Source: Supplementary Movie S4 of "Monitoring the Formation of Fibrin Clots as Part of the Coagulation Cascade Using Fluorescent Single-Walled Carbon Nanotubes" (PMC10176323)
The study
The authors use DPPE–PEG-coated single-walled carbon nanotubes, which bind fibrinogen and fluoresce in the near-infrared, as probes of coagulation. Thrombin is the enzyme that converts fibrinogen to fibrin. There are no cells in the sample.

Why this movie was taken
It is one of a series on microscope slides with different fibrinogen and thrombin concentrations, in PBS or 10% serum, used to track individual nanotubes. Here a droplet of 1 mg/L nanotubes with 0.2 mg/mL fibrinogen in PBS receives thrombin (final 13 µg/mL) a few seconds after imaging starts, without imposed flow. Single panel, greyscale: near-infrared nanotube fluorescence (730 nm excitation, emission above 900 nm, 100x objective). Stated interval 200 ms, exposure 150 ms; the file contains many repeated frames. Printed clock 0 to 599 s. Scale bar 10 µm.

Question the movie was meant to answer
How do the nanotubes move before, during and after thrombin addition, and does their motion change over time?

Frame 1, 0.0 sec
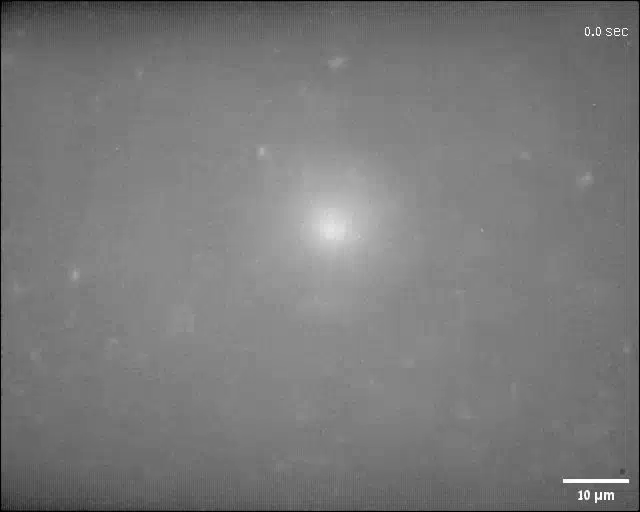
The sample is a cell-free, stripped-down version of the last step of coagulation: soluble fibrinogen in buffer, with lipid-PEG-coated nanotubes that bind it and report where they are by near-infrared fluorescence. Fibrinogen itself is dark here, so any clot must be inferred from how the nanotubes move. From other work, thrombin clips the fibrinopeptides off fibrinogen, exposing knobs that dock into pockets on neighbouring molecules. The resulting fibrin monomers build half-staggered protofibrils, which bundle and branch into a gel. Fibrinogen here is roughly a tenth of its plasma level, so at best a sparse mesh is expected, but the thrombin dose is high, so cleavage should be fast. If nanotubes are built into fibrin, or caged by it, their Brownian wandering should shrink.

At clock zero thrombin has not been added, so fibrinogen should still be soluble and the nanotubes free in liquid. They appear as scattered small spots, some sharp and many faint, consistent with a population spread through depth, with no strands or network pattern linking them. The large diffuse glow at the centre sits at the same place in companion movies of other droplets, so it belongs to the illumination and is not a nanotube aggregate. One frame cannot show mobility; that baseline must come from the next seconds.

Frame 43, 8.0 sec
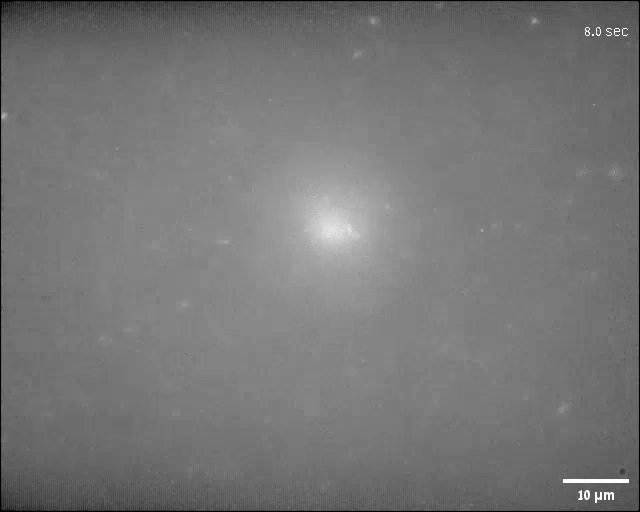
The nanotubes are still moving freely in liquid, which gives the mobile baseline. Almost none of the spots seen at clock zero can be matched to one at 8 seconds, and the pattern reshuffles from second to second. That fits Brownian motion: a nanotube a few hundred nanometres long should diffuse roughly a micrometre or more per second in buffer, enough to leave the thin focal plane quickly. Bound fibrinogen would slow it only modestly. About 34 nanotubes are distinct at any moment, and this number holds steady as individuals are exchanged.

Nothing yet shows fibrin restraining them. A few spots at 8 seconds are drawn out sideways, which may be motion during the exposure, but rod-shaped nanotubes or bundles could look similar.

The central glow stays put while nanotubes pass across it, as expected for uneven illumination. A few pinpoints that never shift are probably camera defects, not trapped nanotubes.

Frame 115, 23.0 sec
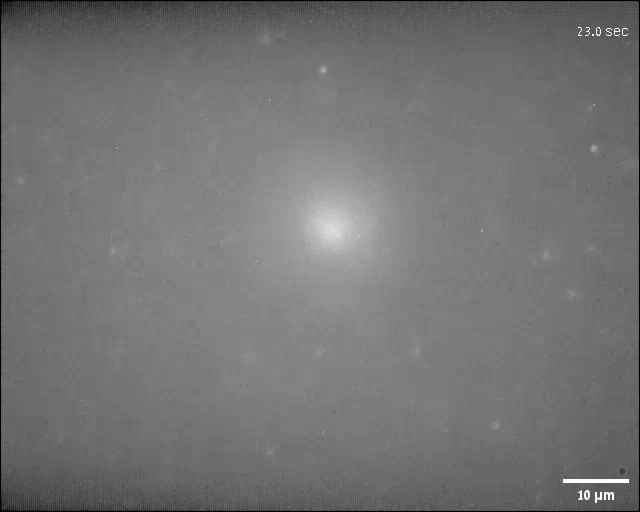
The nanotubes remain mobile through 23 seconds, so no fibrin gel is holding them. Almost every position has changed since 8 seconds. A bright nanotube low in the field at 18 seconds can probably be matched to one about 3 µm away at 20 seconds, as expected for free diffusion in buffer, though identity is uncertain across such gaps. Nanotubes isolated enough to be followed from one second to the next typically step about 2.5 µm, and faster ones must leave focus unrecorded, so this is a lower bound for the unclotted liquid.

No disturbance marks the arrival of thrombin: the background fades only slightly and smoothly, and the number of nanotubes in focus stays at about 34. Fibrinogen is therefore probably still intact, and these seconds are best read as the state before addition.

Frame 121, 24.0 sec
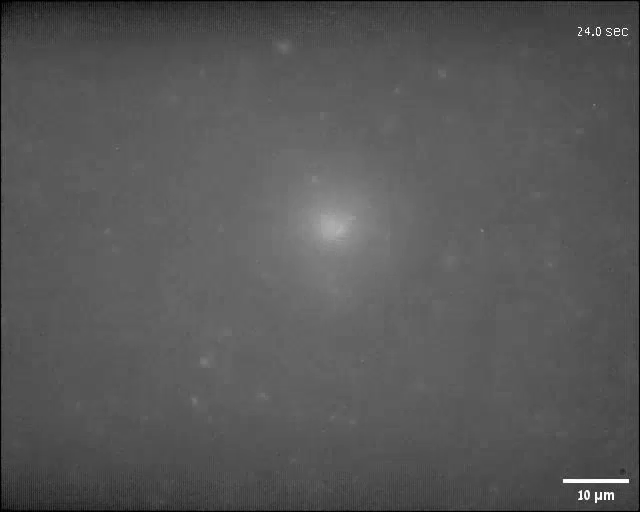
Thrombin has most likely just arrived, but the nanotubes are still free and no fibrin network holds them. Nearly every spot has changed place or left the focal plane within a second. One near the upper edge may have moved about 3 µm, if it is the same nanotube. The fixed pinpoints stay put, so the reshuffling belongs to the liquid and not the camera.

What is new is an abrupt loss of about a quarter of the background across the whole field within one second. Fibrin assembly should not darken everything at once, and thrombin diffusing in would take many seconds to cross this distance. Four companion movies of the same series dim in the same way at 22 to 25 seconds, and in one of them nearly all nanotubes stop within seconds of it, so this is almost certainly the moment of addition. The dimming itself probably comes from diluting or deepening the droplet, or from stray light that changes during pipetting. Fibrinopeptide cleavage would only be starting, so continued mobility says nothing yet about a delay in gelation.

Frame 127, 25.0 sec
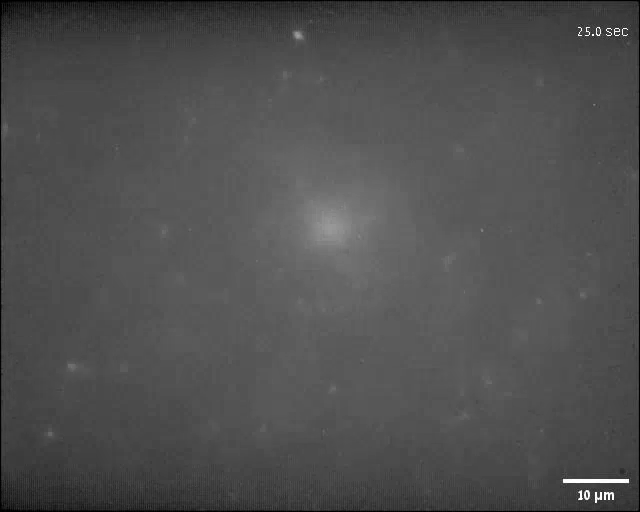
The nanotubes are still diffusing freely, so any fibrin formed by now is too short or too poorly connected to hold them. Most of the spots seen at 24 seconds have been replaced by others a second later. The bright one near the upper edge can probably be matched to a sharper spot about 3 µm away, a plausible step for a nanotube in liquid that also shifted toward focus.

The background has fallen by nearly another tenth and the central glow has weakened, while individual nanotubes remain at least as distinct. That argues against simply weaker excitation and favours less out-of-focus fluorescence or stray light, perhaps because the added thrombin solution dilutes or reshapes the droplet, although a display offset could look similar. Most of the loss came within the first second, as expected for a sudden addition, and this is its tail. From other work, thrombin releases fibrinopeptide A so efficiently that this dose should clip fibrinogen within seconds wherever it has mixed; that step is invisible here.

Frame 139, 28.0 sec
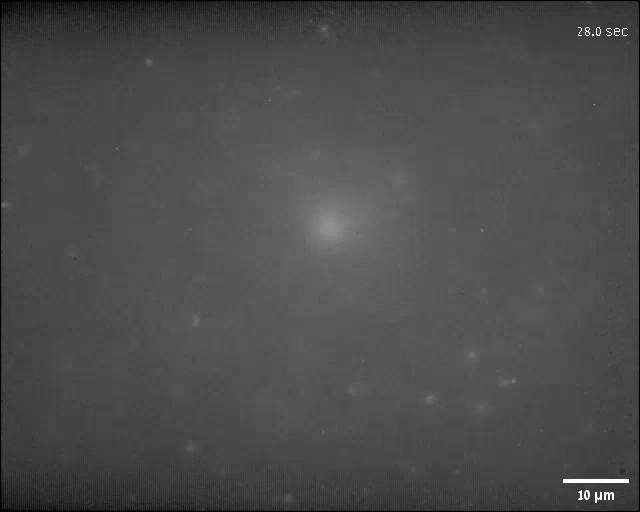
The nanotubes are still moving through liquid, so fibrin is not yet caging them; most spots present at 25 seconds have been replaced by 28 seconds. Two neighbours toward the lower right can probably be followed from 27 to 28 seconds. Both shift roughly 2.5 to 3 µm in the same direction, leftward, which hints at weak local flow on top of Brownian motion, though two pairs could agree by chance. The nanotube near the upper edge may instead creep the other way, so the whole droplet is not simply sliding.

At 26 seconds several nanotubes line up below the central glow, but the row is gone a second later. A chance alignment, or a loose chain leaving focus, is likelier than a fixed fibrin fibre.

The fast part of the dimming is over, with about a third of the background gone, but it still falls by roughly 1% each second. Thrombin solution may therefore still be mixing through the droplet. Monomers and short protofibrils may be forming, still too unconnected to restrain the nanotubes.

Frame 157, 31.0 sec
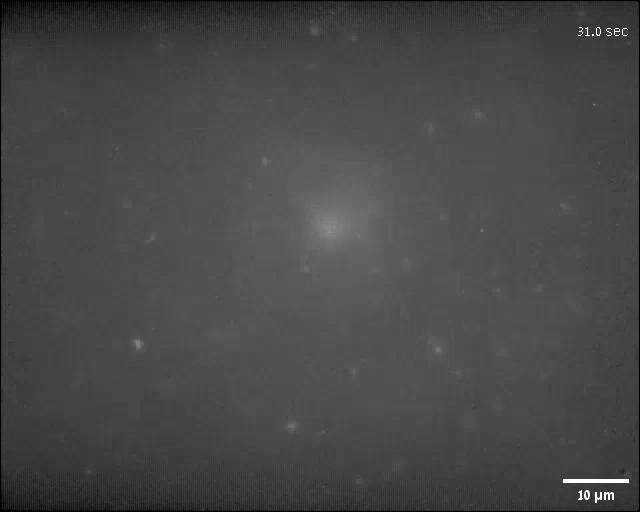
Most nanotubes are still diffusing in liquid, so no continuous fibrin gel has formed. The bright nanotube toward the left at 31 seconds has no clear match a second earlier, and most other spots have also been replaced since 28 seconds.

A few nanotubes, however, now seem to stay in focus longer. The one near the upper edge stays within about 1 µm from 28 to 30 seconds, then shifts roughly 1.5 µm. One beside the central glow can probably be followed from 29 to 31 seconds, moving about 0.5 µm and then nearly 2 µm. Fibrin oligomers on their surface might be adding drag, but longer tubes, small bundles or closeness to the glass would also slow them. Their later, larger steps argue against firm trapping.

These and other tentative tracks share no common direction, so the leftward flow I suggested at 28 seconds is not supported. Thrombin may be cleaving fibrinogen by now, but the motion does not show it.

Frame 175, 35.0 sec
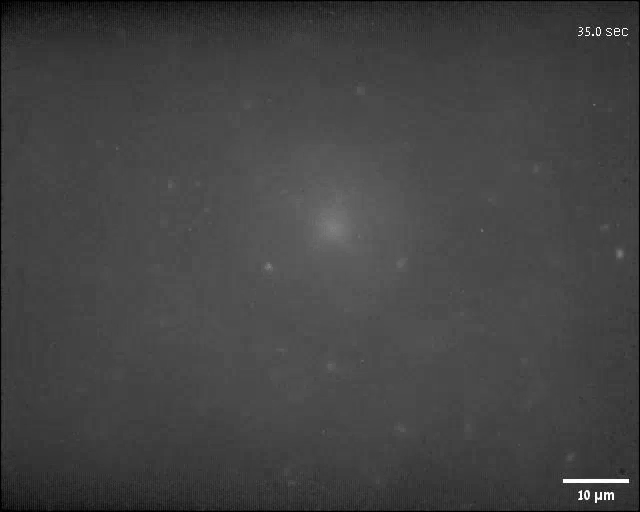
The nanotubes are still exploring the liquid, so the droplet has not gelled around them, but one near the central glow may be lingering. It can probably be followed from 32 to 35 seconds, wandering about 1.5 µm each second yet finishing less than 2 µm from where it started and staying near focus throughout. Fibrin oligomers on its surface or a few loose strands nearby could do this, but so could a longer tube or bundle, or a random walk that happens to double back. Steps this large do not suggest a tight cage.

Other nanotubes behave as before. One toward the lower right moves roughly 2.5 µm from 31 to 32 seconds, then a smaller step, and has faded from focus by 34 seconds. A bright one near the right edge at 35 seconds has no clear predecessor a second earlier. Thrombin may already be making protofibrils, but this exchange through the focal plane argues against a connected mesh.

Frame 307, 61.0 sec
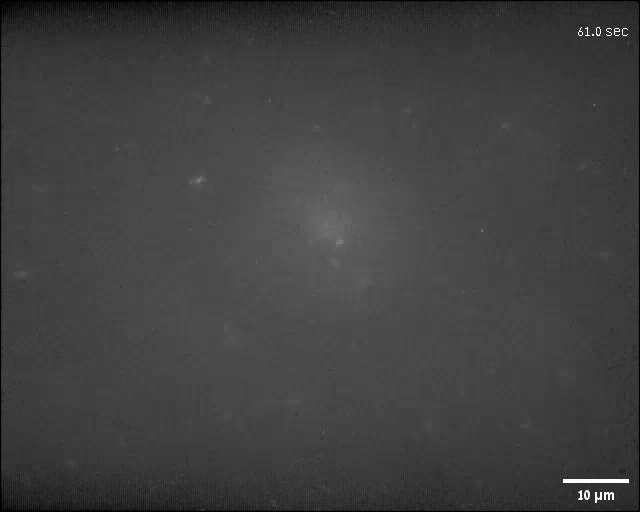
The nanotubes are still exchanging with the liquid above and below the focal plane, so fibrin has not locked the population in place by 61 seconds. Those that can be followed from second to second since the addition step about 2.2 µm, hardly less than the 2.5 µm before it, a difference too small to call slowing. Apart from the fixed camera pinpoints, no spot holds its place for the whole interval. The longest stay is near the upper edge, where one bright nanotube remains within about 3 µm from 48 to 54 seconds.

What has changed is the number: about 34 nanotubes were in focus before thrombin, about 23 at 35 to 48 seconds, and about 18 by the last seconds here. Dilution by the added drop should cause one step down, not this continuing loss, so nanotubes are probably being removed from the liquid. Growing fibrin could gather them into clumps or onto the slide, though plain adsorption to glass or slow mixing could also do this.

Several nanotubes at 61 seconds look drawn out sideways, but the tracked steps show no clear common direction, so steady flow is not supported.

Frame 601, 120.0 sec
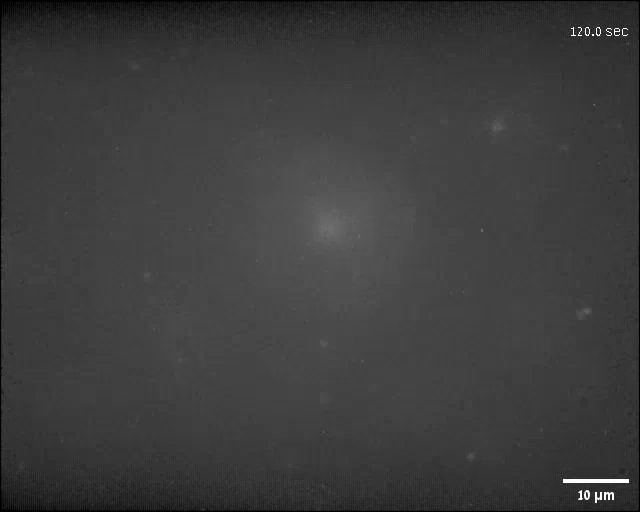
The nanotubes now seem slightly less mobile, but none is held and the droplet has not set. Those followed from second to second in this minute typically step about 1.9 µm, against 2.5 µm before thrombin. Fibrin oligomers or protofibrils attached to the nanotubes would add this kind of drag without trapping them.

The two spots below the central glow at 110 and 120 seconds are not the same lingering pair. The upper nanotube wanders about 8 µm toward the glow by 116 seconds, others pass through, and the resemblance ten seconds later is coincidence. The nanotube near the right edge at 120 seconds can be followed from about 116, drifting a few micrometres; its doubled look may be a bundle.

The loss from the liquid continues, from about 18 nanotubes in focus at the start of the minute to about 10 at its end. Slow, incomplete fibrin growth would fit: from other work, stable clots were already difficult to form below about 0.36 mg/mL fibrinogen (PMC13749047), and here there is only 0.2. Adhesion to glass could also remove nanotubes, and losing the fastest ones would make the rest look slower.

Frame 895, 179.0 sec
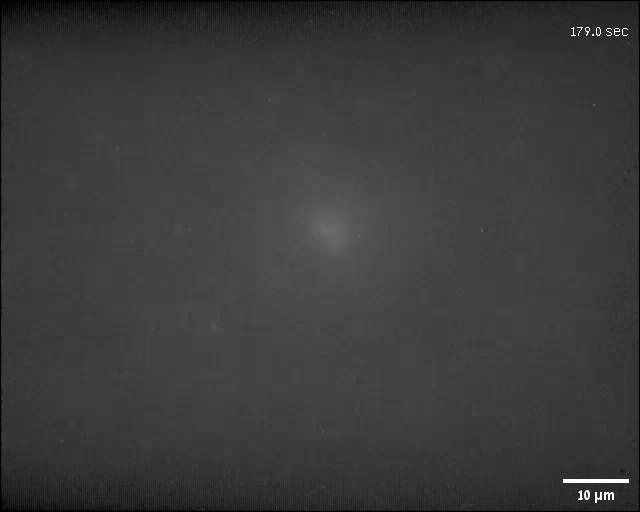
The remaining nanotubes are moving more slowly, as if loaded with fibrin or in a thicker liquid, yet fibrin has still not set around them. The typical one-second step is now about 1.5 µm, against 2.5 µm before thrombin. Displacement over two seconds grows as free diffusion predicts, so this is added drag and not a cage. One nanotube below and right of the glow shows the change: from about 144 to 150 seconds it stays within roughly 2 µm, where a baseline nanotube would probably have wandered about twice as far.

The nanotubes in focus have similar brightness to those at the start, so the slowing is not simply explained by large bright bundles being left behind, although smaller, faster nanotubes may be escaping notice. Fibrin oligomers on each nanotube, or soluble protofibrils in the liquid, are the likeliest source of drag.

The number in focus has fallen further, to about seven, and by 179 seconds few are distinct, mainly one toward the lower left. This continues a steady decline since the addition. Fibrin clumps or a layer elsewhere may be gathering them, but sticking to glass or focus drift remains possible.

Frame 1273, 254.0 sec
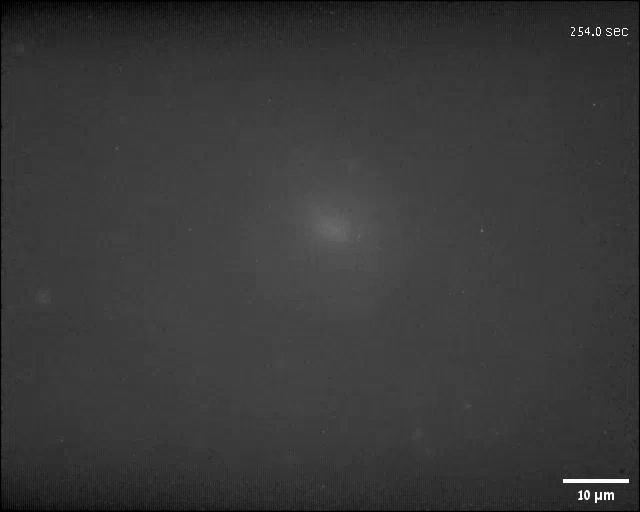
The nanotubes stay slowed but not immobilised through 254 seconds. Those followed from second to second step about 1.7 µm, still well below the pre-thrombin 2.5 µm, and their displacement keeps growing with time. None persists in place; the only constant points are the fixed camera pinpoints. Fibrin oligomers or a dilute suspension of protofibrils could supply this drag without forming a gel.

Between about 191 and 198 seconds the number in focus recovers to around ten, sharp and blurred, then falls back to four or five. This brief rise on a falling trend is what a patchy liquid would give: a cluster of nanotubes drifts through the plane, and the plane then samples depleted fluid again. A nanotube toward the upper left stays within roughly 2 µm from 238 to 241 seconds before leaving.

Nanotubes at 254 seconds are mostly soft, out-of-focus discs. Fibrin forming elsewhere may be collecting the rest, but adsorption to glass or focus drift would also thin them out. Bleaching is less likely, since nanotubes are generally photostable and fresh ones should replace any lost from a liquid.

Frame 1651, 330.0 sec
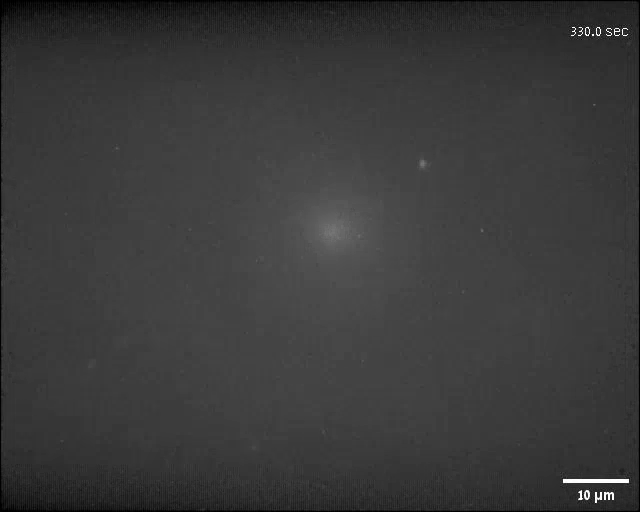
The nanotubes are slower again, yet fibrin still is not holding them in this plane at 330 seconds. Typical one-second steps have shrunk to about 1.3 µm, half the value before thrombin. One sharp nanotube beside the glow can be followed almost continuously from 308 to 332 seconds. It wanders back and forth, ends about 12 µm from where it began, and behaves like a freely diffusing particle at about half the baseline diffusion coefficient. That a nanotube now stays near focus for over 20 seconds is itself a sign of lower mobility, because baseline nanotubes usually leave within a few seconds. It is dragged, not caged.

Two clear nanotubes below the central glow can likewise be followed for several seconds up to 270, then are gone by 272.

The plane holds only three or four distinct nanotubes on average and sometimes almost none. Progressive slowing together with progressive loss fits fibrin building up on nanotubes and carrying many of them out of the liquid, by aggregation or by attachment to a surface. Adsorption to glass, settling of clumps and focus drift remain possible for the loss.

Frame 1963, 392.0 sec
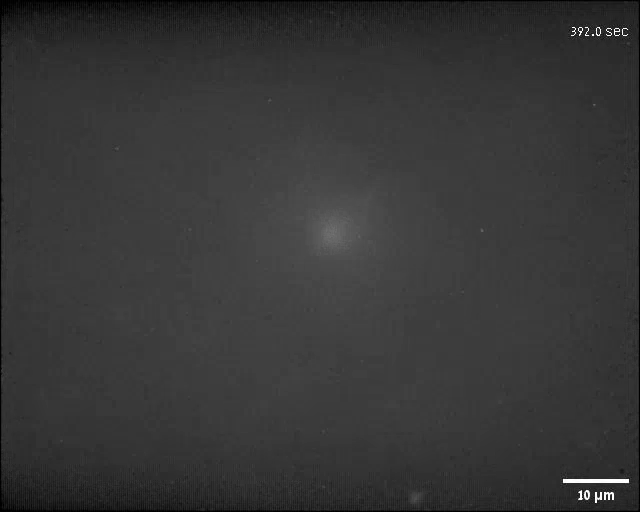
The few nanotubes still reaching this plane remain slow but mobile, so fibrin is not holding them. Their typical one-second step is about 1.2 µm, half the value before thrombin, though few are left to measure. One toward the lower left can be followed from about 376 to 390 seconds while it wanders roughly 10 µm. Another near the lower edge enters brightly at 388 seconds and stays within about 2 to 3 µm until 392, where it looks blurred. Both stay near focus far longer than nanotubes did at the start, yet neither is fixed.

The plane averages only about two distinct nanotubes, compared with about 34 before thrombin. Fibrin clumps or a layer elsewhere may be retaining those that once exchanged through here, but none is visible, and adsorption to glass, settling or a lasting focus shift would fit the loss equally well. With so few probes the motion test is weak: because fibrin is dark, the empty space could hold liquid, soluble protofibrils or a loose mesh. The steady wandering of the remaining nanotubes favours liquid with extra drag.

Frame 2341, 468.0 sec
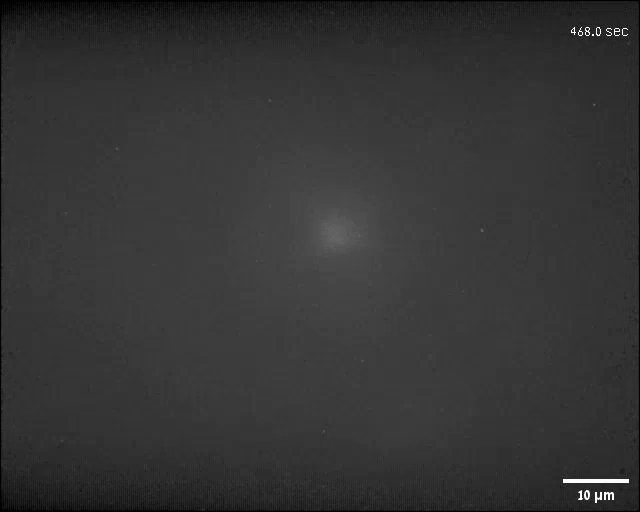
The surviving nanotubes show their lowest mobility yet, but fibrin still does not hold them. Typical one-second steps are about 1.15 µm, less than half the value before thrombin, and displacement over two seconds grows a little less than free diffusion predicts. That may be a first hint of soft restraint, but the sample is small. One bright nanotube in the lower field can probably be followed from 401 to about 424 seconds, travelling only about 8 µm in 23 seconds while staying near focus. Its link to a sharp spot farther up at 430 seconds is uncertain, because neighbours pass close by. Fibrin coating it or drag from protofibrils would explain this; a larger bundle could do so too.

A faint spot below the central glow appears near the same place around 405 and 418 seconds, but it is absent for most of the time between, so it is not a held nanotube.

From about 430 seconds the plane averages little more than one nanotube. The loss therefore continues, and its destination (clot elsewhere, surface layer or settled clumps) is still unseen.

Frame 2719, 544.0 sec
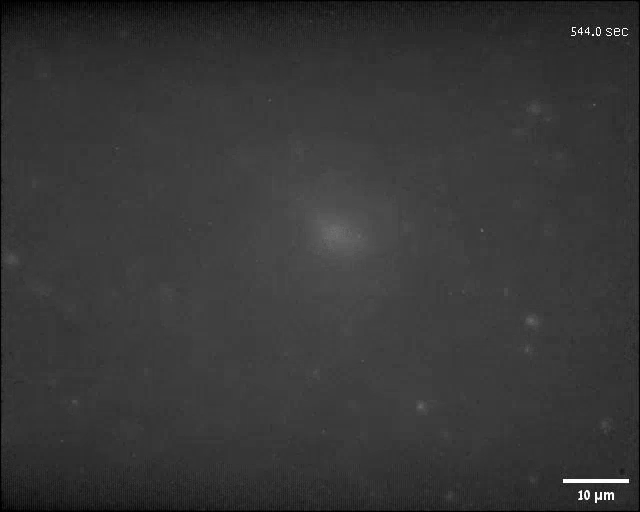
A layer of nanotubes that are already immobilised comes into focus between about 534 and 540 seconds. Until 531 seconds the plane holds about one nanotube on average; one toward the upper left wanders within about 5 µm from 469 to 486 seconds, so the liquid here is still not locked. From 534 seconds wide, faint discs appear, and over about five seconds they shrink together into spots at the same places. Nanotubes carried in by flow or diffusion would slide across the field; these sharpen where they are, so the focal plane moved onto them. When they stopped moving is therefore unknown, and it could have been minutes earlier.

More than fifteen lie across the field, more of them toward the right, and from 538 to 544 seconds they hold their places while earlier nanotubes stepped over a micrometre each second. This layer could be fibrin anchored to the slide, with the nanotubes bound through their fibrinogen coat, or nanotubes adsorbed directly to glass. It probably explains where some of those missing from the liquid went. The spots trace no strands, so the network itself remains unseen.

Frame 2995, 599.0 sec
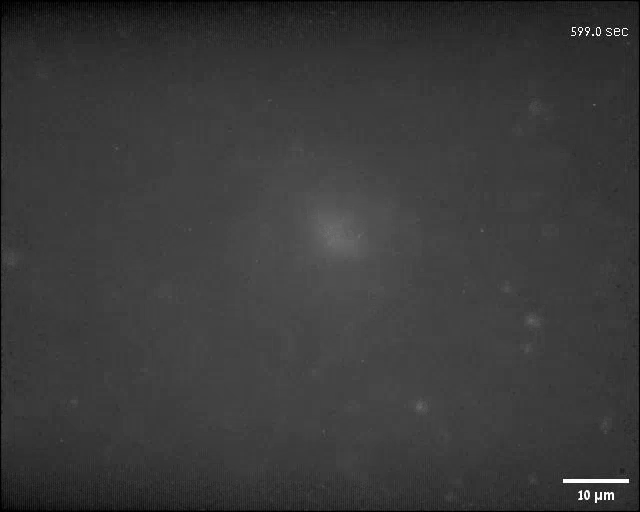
The nanotubes in this layer are immobilised, the clearest restraint in the movie. About seventeen, including the two brightest toward the lower right and a close pair toward the upper right, hold their places until 599 seconds, most of them to within about 0.1 µm. Their displacement is no larger after 40 seconds than after a few seconds, so they are neither creeping nor rattling in a visible cage. Even the slowed nanotubes seen earlier in the liquid would have wandered about ten micrometres. Because they stay fixed relative to the camera and to each other, drifting clumps are also excluded.

Fibrin anchored to the slide could hold them this tightly, most likely by binding their fibrinogen coat. Direct adsorption to the glass would look the same; from other work, lipid-PEG-coated nanotubes stick little to glass (PMC5707610), but a fibrinogen coat could change that.

A few other nanotubes appear for only a second or a few seconds, around 548 and 555 to 564 seconds, so some liquid and some mobile nanotubes remain beside the layer. The fixed ones soften and sharpen together several times, including at the end, as expected for small focus shifts and not for release.

